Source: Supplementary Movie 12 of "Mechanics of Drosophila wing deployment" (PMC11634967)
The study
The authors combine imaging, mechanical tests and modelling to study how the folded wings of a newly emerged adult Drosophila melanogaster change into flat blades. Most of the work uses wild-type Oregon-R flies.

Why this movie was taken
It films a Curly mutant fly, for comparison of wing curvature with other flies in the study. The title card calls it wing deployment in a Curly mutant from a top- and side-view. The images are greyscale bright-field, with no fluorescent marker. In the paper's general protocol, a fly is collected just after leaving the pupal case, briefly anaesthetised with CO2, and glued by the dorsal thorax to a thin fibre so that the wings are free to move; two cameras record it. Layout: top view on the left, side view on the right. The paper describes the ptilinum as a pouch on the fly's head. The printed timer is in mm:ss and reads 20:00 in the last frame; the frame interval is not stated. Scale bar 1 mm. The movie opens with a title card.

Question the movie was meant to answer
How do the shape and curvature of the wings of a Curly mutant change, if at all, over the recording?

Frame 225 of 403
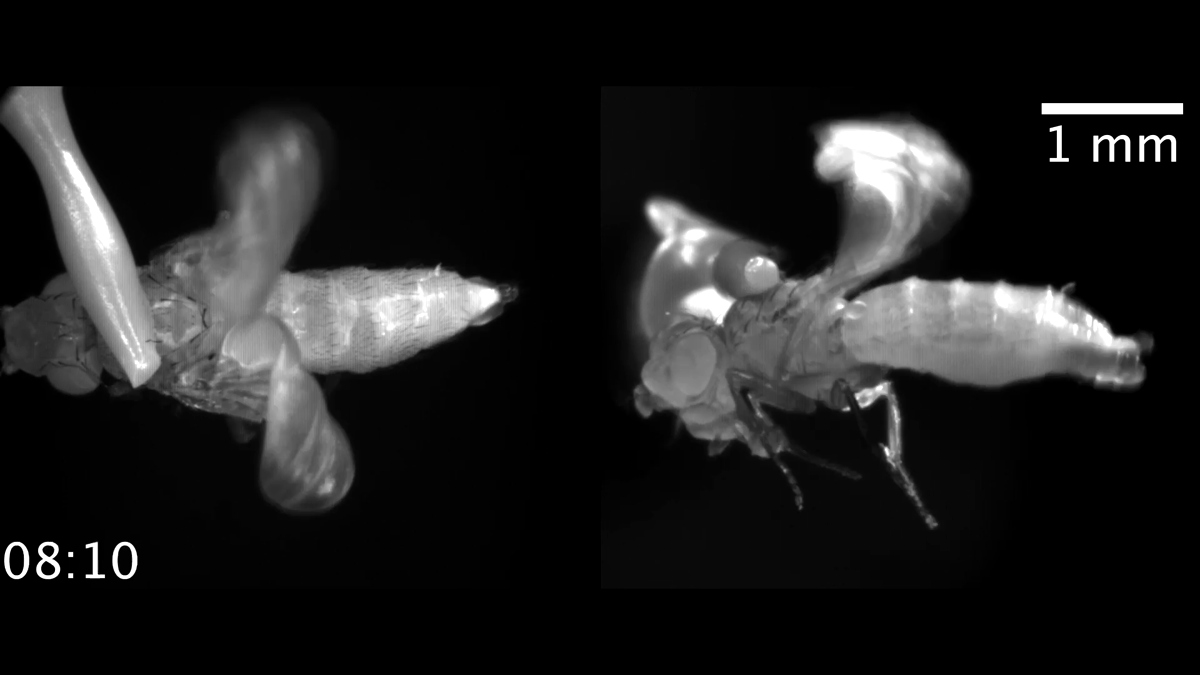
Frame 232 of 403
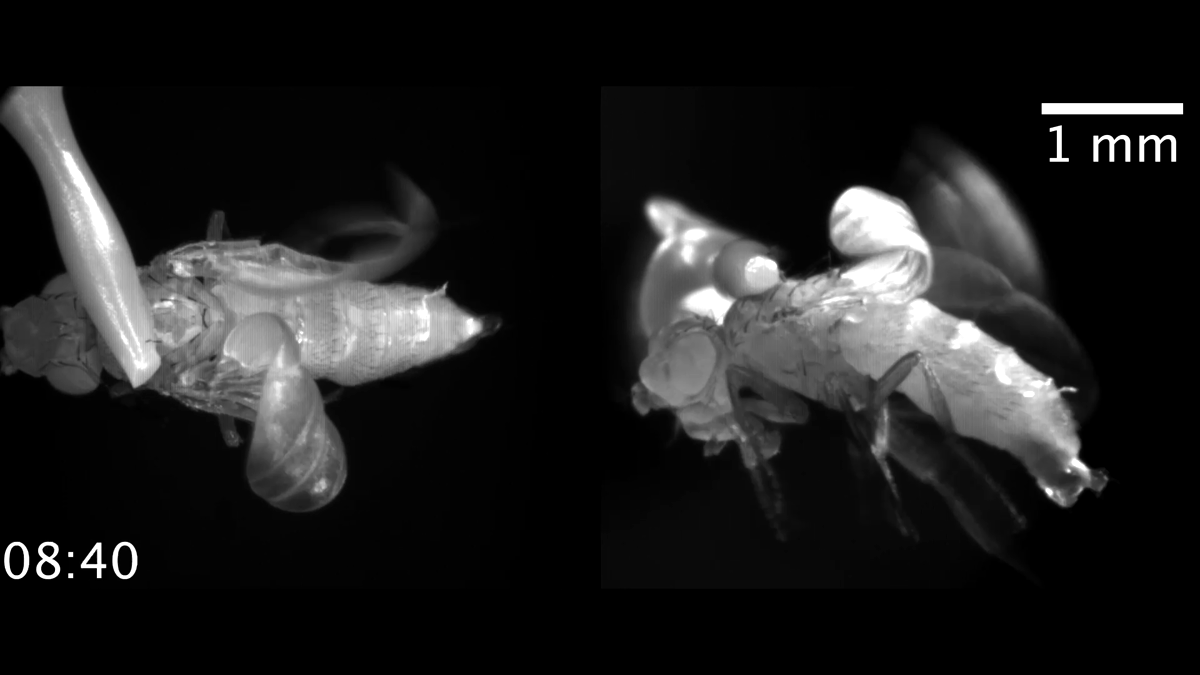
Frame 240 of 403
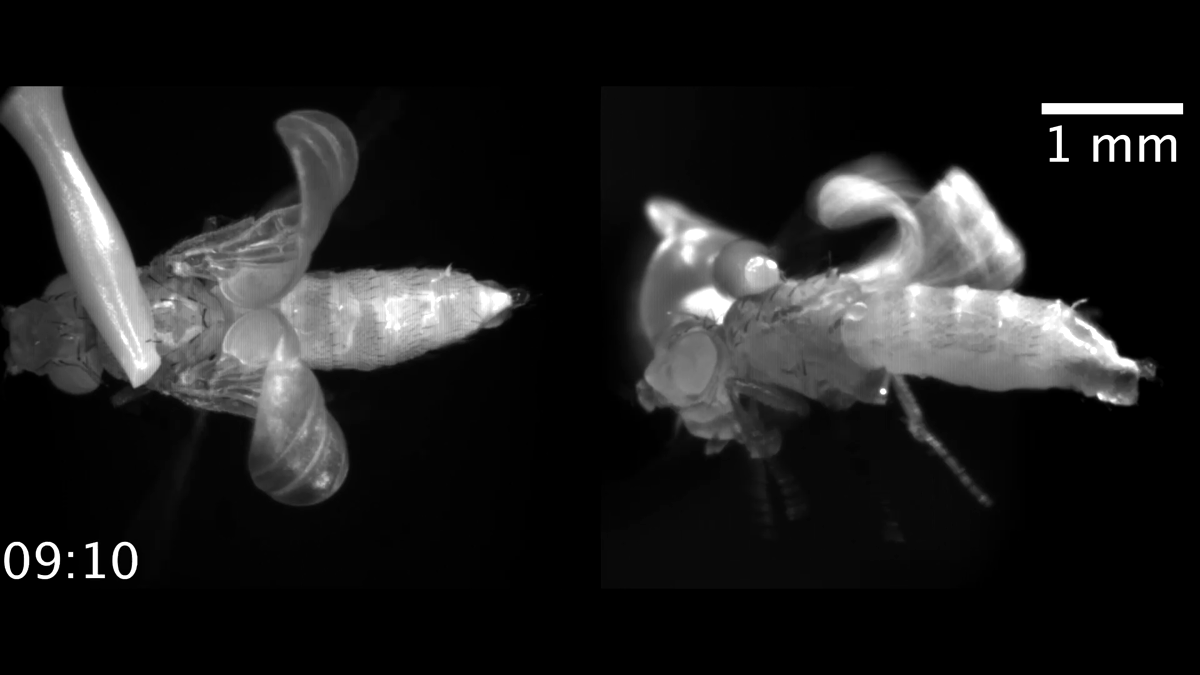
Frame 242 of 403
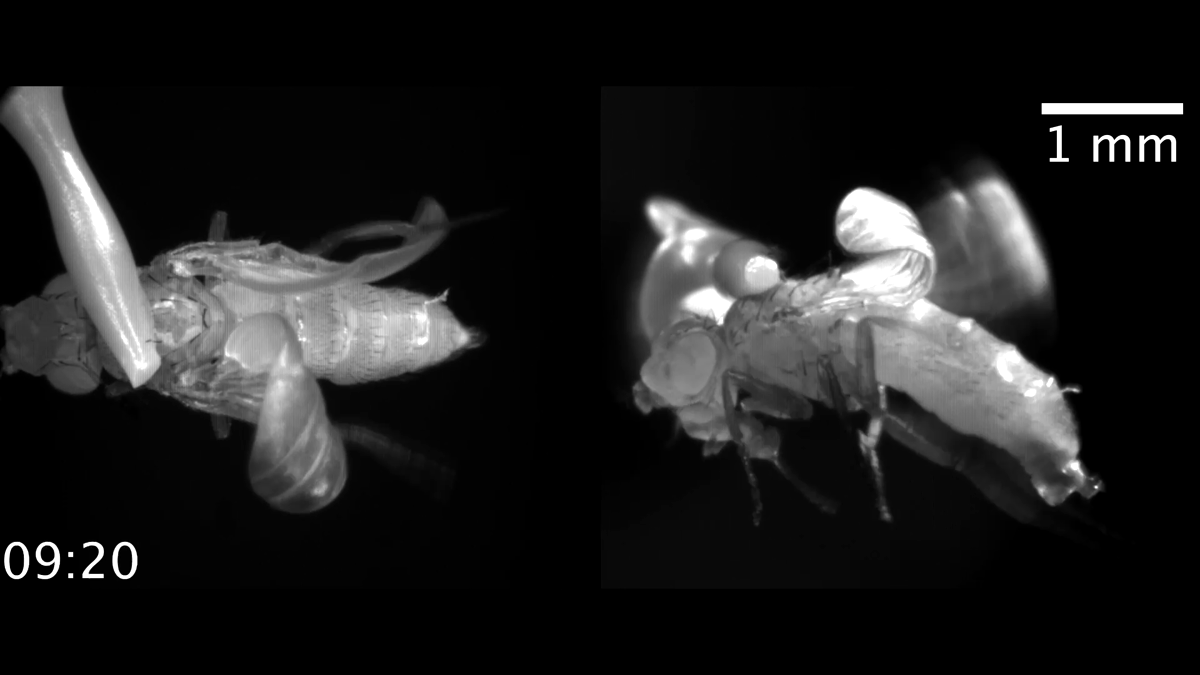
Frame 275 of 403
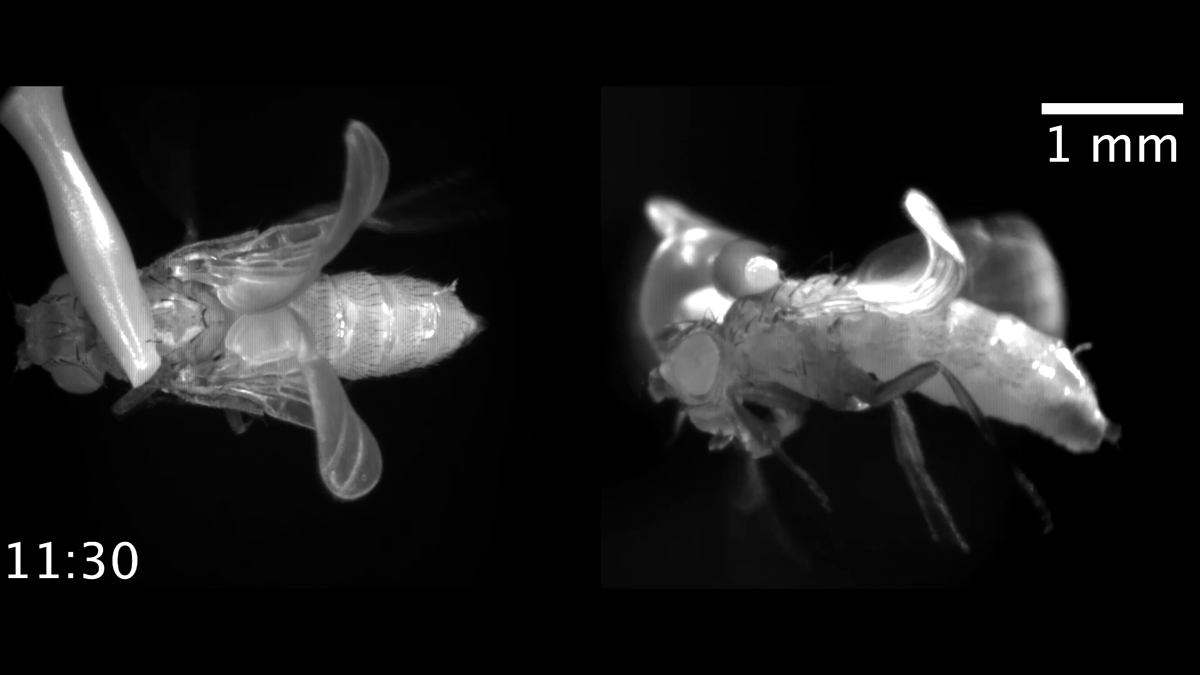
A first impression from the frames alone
A curled blade may straighten briefly during a wing sweep, then spring back. At 10:10 the near blade seems to lie along the flank almost to the tail, thin and broad with veins showing. From above it looks nearly straight, with only a small terminal hook. At 11:40 it again looks like a broad translucent sheet in profile. In the later still views it is strongly bent. If the straightening is real, the Curly blade at this age is a compliant shell with a preferred bend that hinge motion can override, possibly by a tape-spring or snap-through mechanism. The notes say only that the blades return bent. Blur and viewing the curl face-on could imitate flattening.

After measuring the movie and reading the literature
Hind legs may briefly straighten soft Curly wings
In a few still pictures of one newly emerged Curly fly, a normally bent wing lies nearly straight along the body while a hind leg is raised beside it, and it is bent again ten seconds later, which looks like ordinary handling of a flexible wing but whose cause was not tested.

The key test cannot be run. The movie holds one picture every 10 s, so no sweep is filmed and neither the force on the wing nor its spring-back is seen in motion. What follows concerns one Curly fly.

Curly wings stay curled upward. The first reader thought the near wing straightened at 10:10 and 11:40 and suggested hinge motion, perhaps with snap-through. If a wing keeps its curl and only turns at the hinge, its hinge-to-tip distance is fixed, and any camera can only shorten it. At 10:10 this distance is about 2.1 mm from the top and 2.3 mm from the side, against about 1.64 mm at rest. Viewing angle therefore does not explain 10:10, unless my hand-picked points are further off than assumed. The wing is bent again in the next picture.

The rest is weaker. Of 13 swept-wing events, 3 pass in both views (4:20, 9:40, 10:10), two of them barely. Up to three more pass from the side only (8:40, 8:50, 15:00). Seven pass in neither, including 11:40, where the top camera mainly shows the bent rest pose. The cameras evidently do not fire together. So one of the reader's two events stands.

What pushes the wing? A raised hind leg or tarsus is beside the swept wing in 11 of 11 swept pictures, scored by eye. At 15:00 the side picture holds both a raised bent blade and a low straight blade with a tarsus at its tip. Leg handling is the likeliest cause, about 0.6. But a leg is also up in the seven events without measurable lengthening, tarsi appear behind resting wings, and no sweep lacks a leg. Leg and hinge causes cannot be separated. The double image may mean two states, or just a stroke pausing at both ends; snap-through has no specific support.

The paper's Curly images and curvature plots and searched text do not report this. Other movies contain no second Curly fly.

The nearest paper opened shows adult fly wings bending under point loads and recovering, and names grooming as a reason for flexibility. Wing cleaning is a standard grooming module. What remains new is small: a still-soft Curly blade can lie nearly straight and then curl again. Synchronised high-speed filming, with and without hind legs, would test the cause.

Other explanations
1) Hinge motion or inertia alone: 0.2. For: the blade moves fast (blur) and every leg event is also a hinge event. Against: far wings swept back at 9:00 and 9:20 still stand up, bent; a leg is up in 11 of 11 swept pictures.
2) Viewing angle, blur or unsynchronised cameras imitate flattening: 0.15 for 10:10; at least 0.5 for 11:40. For: views disagree at 11:30 and 11:40; hand landmarks. Against at 10:10: each single view exceeds the rest chord.
3) Snap-through or tape-spring: 0.03. The double images at 8:40 and 15:00 show two positions in one picture, which could suggest two states, but a blade that pauses at both ends of a stroke, or frame averaging, gives the same picture. Hooked and partly bent shapes also occur. No test possible at 10 s sampling.
4) Lasting flattening: excluded for 10:10.
(1 and 3 overlap with real straightening; 2 is the not-real case.)

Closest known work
Nearest, opened: PMC6361194. Adult fly wings deform under point loads and recover (0.87 +/- 0.15 in Drosophila); flexibility is said to be needed in grooming and flight. Same: a fly wing bends under load and springs back. Differs: mature normal wings, measured loads. Left as new: only the sight of a still-soft Curly blade lying straight and curling again, in one fly.
PMC4136539 (opened): sweeps with front or hind legs aimed at a stimulated body part; wing cleaning is a grooming module. No wing shape.
PMC4654585 (opened): Curly is duox; origin of curl, no mechanical flattening in passages read.
PMC11634967 (opened): soft viscoelastic wing tissue (6-29 s, folded wing); no Curly flattening.
PMC10448111, PMC6936260 (opened): no leg-wing contact in passages read.
PMC3855175 (search result only): asymmetric bending of a beetle hind wing.

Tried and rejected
Joint 3D reconstruction from both views was abandoned: offsets between views were inconsistent and views disagree in time. The same chord test applied to all scored sweeps failed in 7 of 13, so a general claim that sweeps straighten the wing was dropped. My first pass listed 10 swept pictures ending at 11:40; the late montage added 15:00, making 11. 11:40 was dropped as support. Mask areas show gradual pose drift, no step at 10:10. Straightening with and without legs could not be compared, as no sweep lacked a leg. Literature searches found nothing closer.

